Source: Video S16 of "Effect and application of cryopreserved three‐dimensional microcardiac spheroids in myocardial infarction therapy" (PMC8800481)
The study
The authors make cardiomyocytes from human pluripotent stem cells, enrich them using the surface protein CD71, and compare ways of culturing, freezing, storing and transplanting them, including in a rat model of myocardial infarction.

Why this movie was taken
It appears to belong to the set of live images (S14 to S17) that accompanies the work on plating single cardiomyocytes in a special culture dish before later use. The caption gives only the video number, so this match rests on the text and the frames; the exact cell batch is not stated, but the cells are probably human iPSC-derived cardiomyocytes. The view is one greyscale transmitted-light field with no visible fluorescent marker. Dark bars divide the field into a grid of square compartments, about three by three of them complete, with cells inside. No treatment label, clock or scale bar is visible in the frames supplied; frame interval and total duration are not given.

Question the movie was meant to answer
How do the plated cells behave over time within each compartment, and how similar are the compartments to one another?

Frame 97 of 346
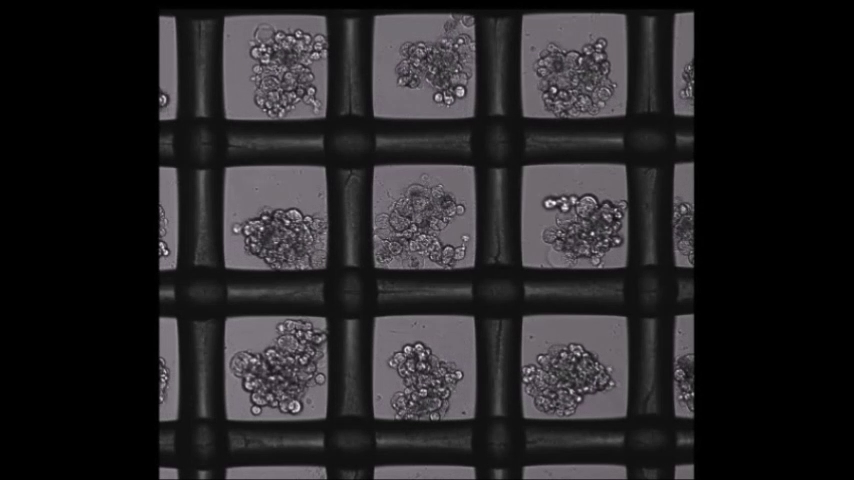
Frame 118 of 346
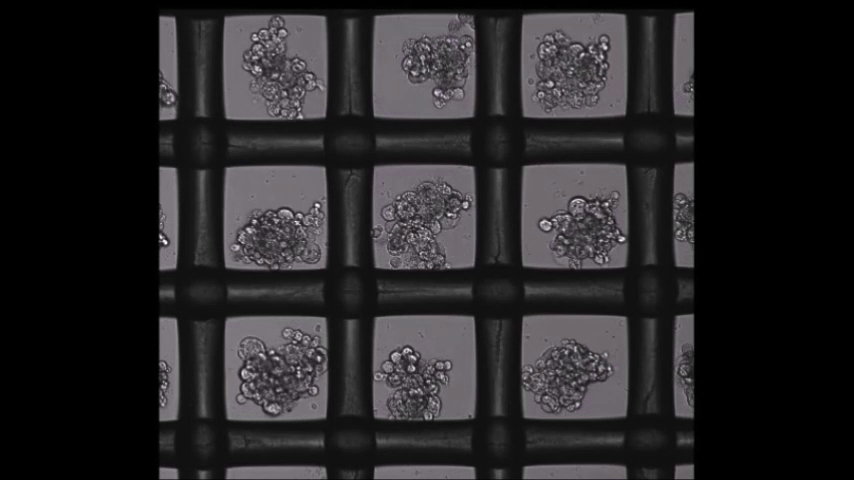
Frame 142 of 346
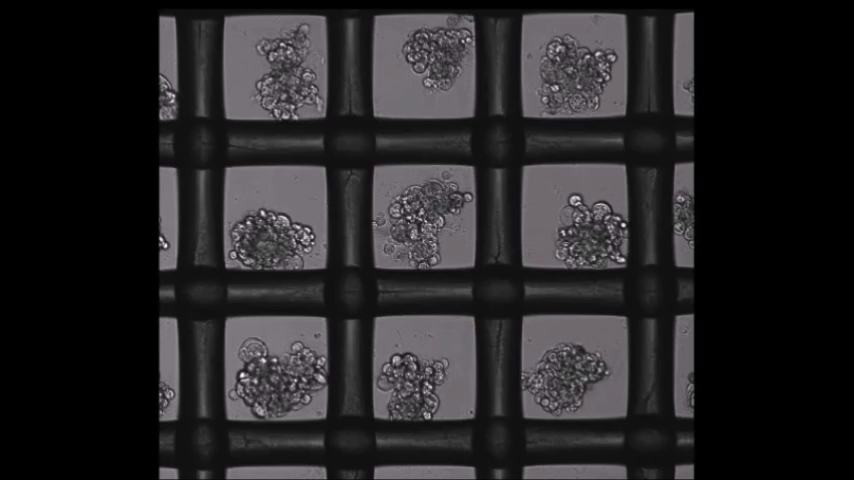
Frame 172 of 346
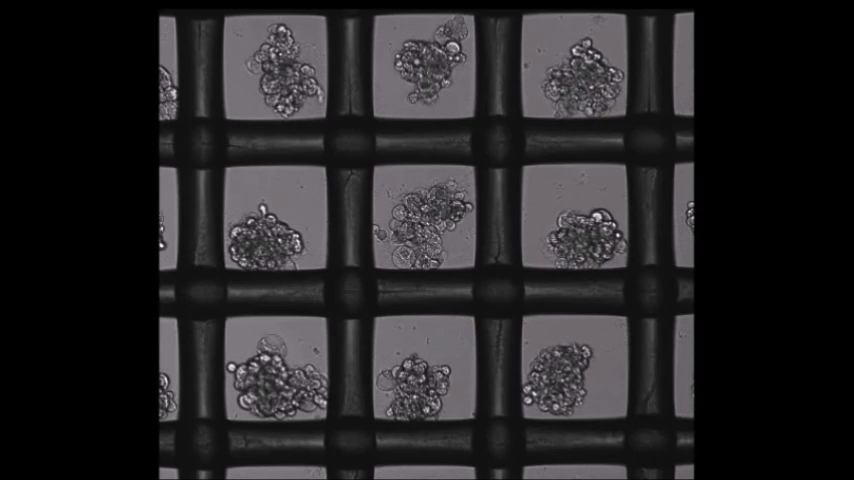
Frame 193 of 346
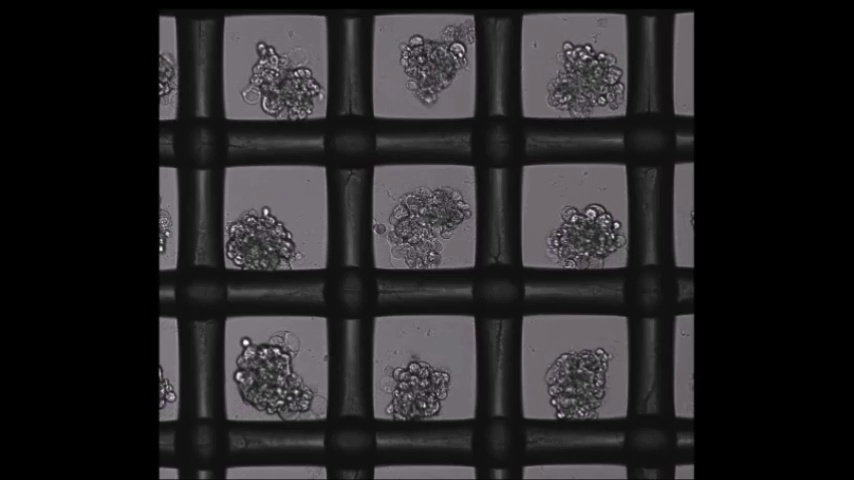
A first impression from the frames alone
A pale balloon persists and seems to enlarge for most of the movie, acquiring foam-like inner partitions. The frames show a thin-walled sphere standing out on the lower-left mass by about frames 97-109. It moves along the margin as the mass turns, looks partitioned from about 208, spans about four cell diameters before 304, shortens near 304-310, and at 346 contains a Y-shaped wall joining smaller chambers. In general, an ordinary necrotic bleb usually ruptures or fades, so persistence with apparent enlargement and partition suggests several sealed, pressurised compartments. These could be fused blebs, vacuolated cells, or a fluid-filled cyst made by a few non-cardiomyocyte cells pumping ions. Whether one object is followed throughout is an inference, because the mass turns and overlapping spheres merge in projection.

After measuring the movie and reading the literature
Pale balloon persists; its inflation is not shown
On one clump of lab-grown human heart cells, a pale balloon or bubble cluster stays attached for most of the recording and its outline widens, but the widening begins when further chambers come into view, so the film does not show one sphere steadily inflating.

What cannot be tested comes first. The film has no membrane dye, viability stain, z-stack or frame interval, so neither the balloon's nature nor its sealing is known. The claim concerns one object in one compartment.

A pale, thin-walled sphere sits on the lower-left clump of cardiomyocytes. It is recognisable by frames 76-82 and can be followed to about 187. A pale cluster then stays on the clump to the last frame. The 346 frames contain only about 116 distinct images.

Steady inflation of one sphere is not shown. While it is single, median fitted diameter changes from 31.0 to 32.5 pixels over 27 distinct images. A second chamber adjoins it by 190-199 and others follow. The hand outline then reaches 37-40 pixels at 250-301. Among 17 later frames, the largest chamber is no bigger than 31 pixels in 15, against about 29 at the start, and is larger in 2 (34 and 36 pixels).

Some measurements point the other way. The automatic outline rises with time to frame 306 (rho 0.48), with late medians of 41-49 pixels, and at 232 and 244 the whole outline fits one large circle. Other late fits scatter or fail. One enlarging, vacuolated cell therefore remains possible, at about 0.25, helped by a granular crescent at 139-157.

I favour several swollen cells or blebs held together, about 0.62. Their touching or overlapping walls would look like foam. Large pale spheres appear in 3 of 4 compartments examined closely, and a walled cluster in 2. Death, passive swelling and the origin of the chambers are inferred; rotation may simply have brought some into view. An ion-pumping cyst is unlikely, because no lining is resolved and the largest chamber ends at 24-25 pixels.

In S17, the only comparable other movie viewed, no chambered balloon was clear. S14 and S15 were uninformative; S11 and S12 were not viewed.

The paper uses this movie for uniform aggregate formation. Figure 1J does not show the structure. Supplementary Figure S4 may bear on this experiment and was not opened, so absence from the paper is provisional. The nearest known result opened, PMC12779560, reports ballooning when necroptotic membranes fail to rupture (abstract passage). What is left is several chambers persisting together on an aggregate: a modest, untested variant of known cell swelling.

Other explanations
1. One enlarging cell or envelope with internal vacuoles, about 0.25. For: granular crescent beneath a clear cap within one outline at 139-157; rings inside a larger outline at 244-304; good single-circle fits at 232 and 244, and the 34-36 px outlines at 271-283. Against: little growth over 27 images while single; the largest chamber is within error of the start, or smaller, in 15 of 17 frames.
2. Optical effect of tumbling, focus and projection of unrelated spheres, with no lasting cluster, about 0.09. For: the mass turns and object contrast changes at 160-166 and 244-262. Against: tracking to 187 and continued attachment afterwards. Projection also contributes to partitions under the main reading. Focus was not measured independently.
3. Cyst lined by ion-pumping non-cardiomyocytes, about 0.04. For: sealed-looking chambers; the sorted population is 77.6% cTnT-positive in Fig 1B. Against: no lining resolved and the largest chamber ends smaller. No marker or ouabain test exists.
Compression alone is unlikely: walls persist through many distinct images, with interior SD 12-29 against background SD about 1-1.7 grey levels.

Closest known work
Nearest opened: PMC12779560 (only an abstract passage was returned). Same: ballooning morphology when plasma membrane rupture fails in necroptosis. Differs: defined genetic loss and stimulus, not cardiomyocyte aggregates. Left over here: several chambers persisting together on an aggregate surface, in one film without stains.
PMC6023212 (opened): time-lapse of spheroid formation in microwells; measures shape; the returned passages do not describe surface balloons.
Abstracts only: PMC3513597 (oncosis: sodium influx, swelling, blebbing, rupture); PMC5459805 (ballooning of many platelets in an aggregate); PMC3118192 and PMC6347595 (drug-induced vacuolisation, the nearest analogue of rival 1).
No paper found reports this exact structure, but the search covered titles and abstracts only.

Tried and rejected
First circle search: rejected, because overlays showed it locking onto inner walls or drifting. Second boundary fit: relied on for 109-189; later fits scatter or fail and are reported only as evidence against my reading. Hand ellipses and chamber circles were not blinded and carry about 2 px uncertainty, so the 15-of-17 count is a hand measurement. Progressive clearing: interior SD falls from 28.6 to 12.6 between 88 and 160 but then rises and falls, with early contamination by neighbours; no claim made. Partition angles were not measured, because projection makes them uninterpretable. Not run: blinded remeasurement, a focus measure, viewing of S11 and S12, Supplementary Figure S4; no calls remain.

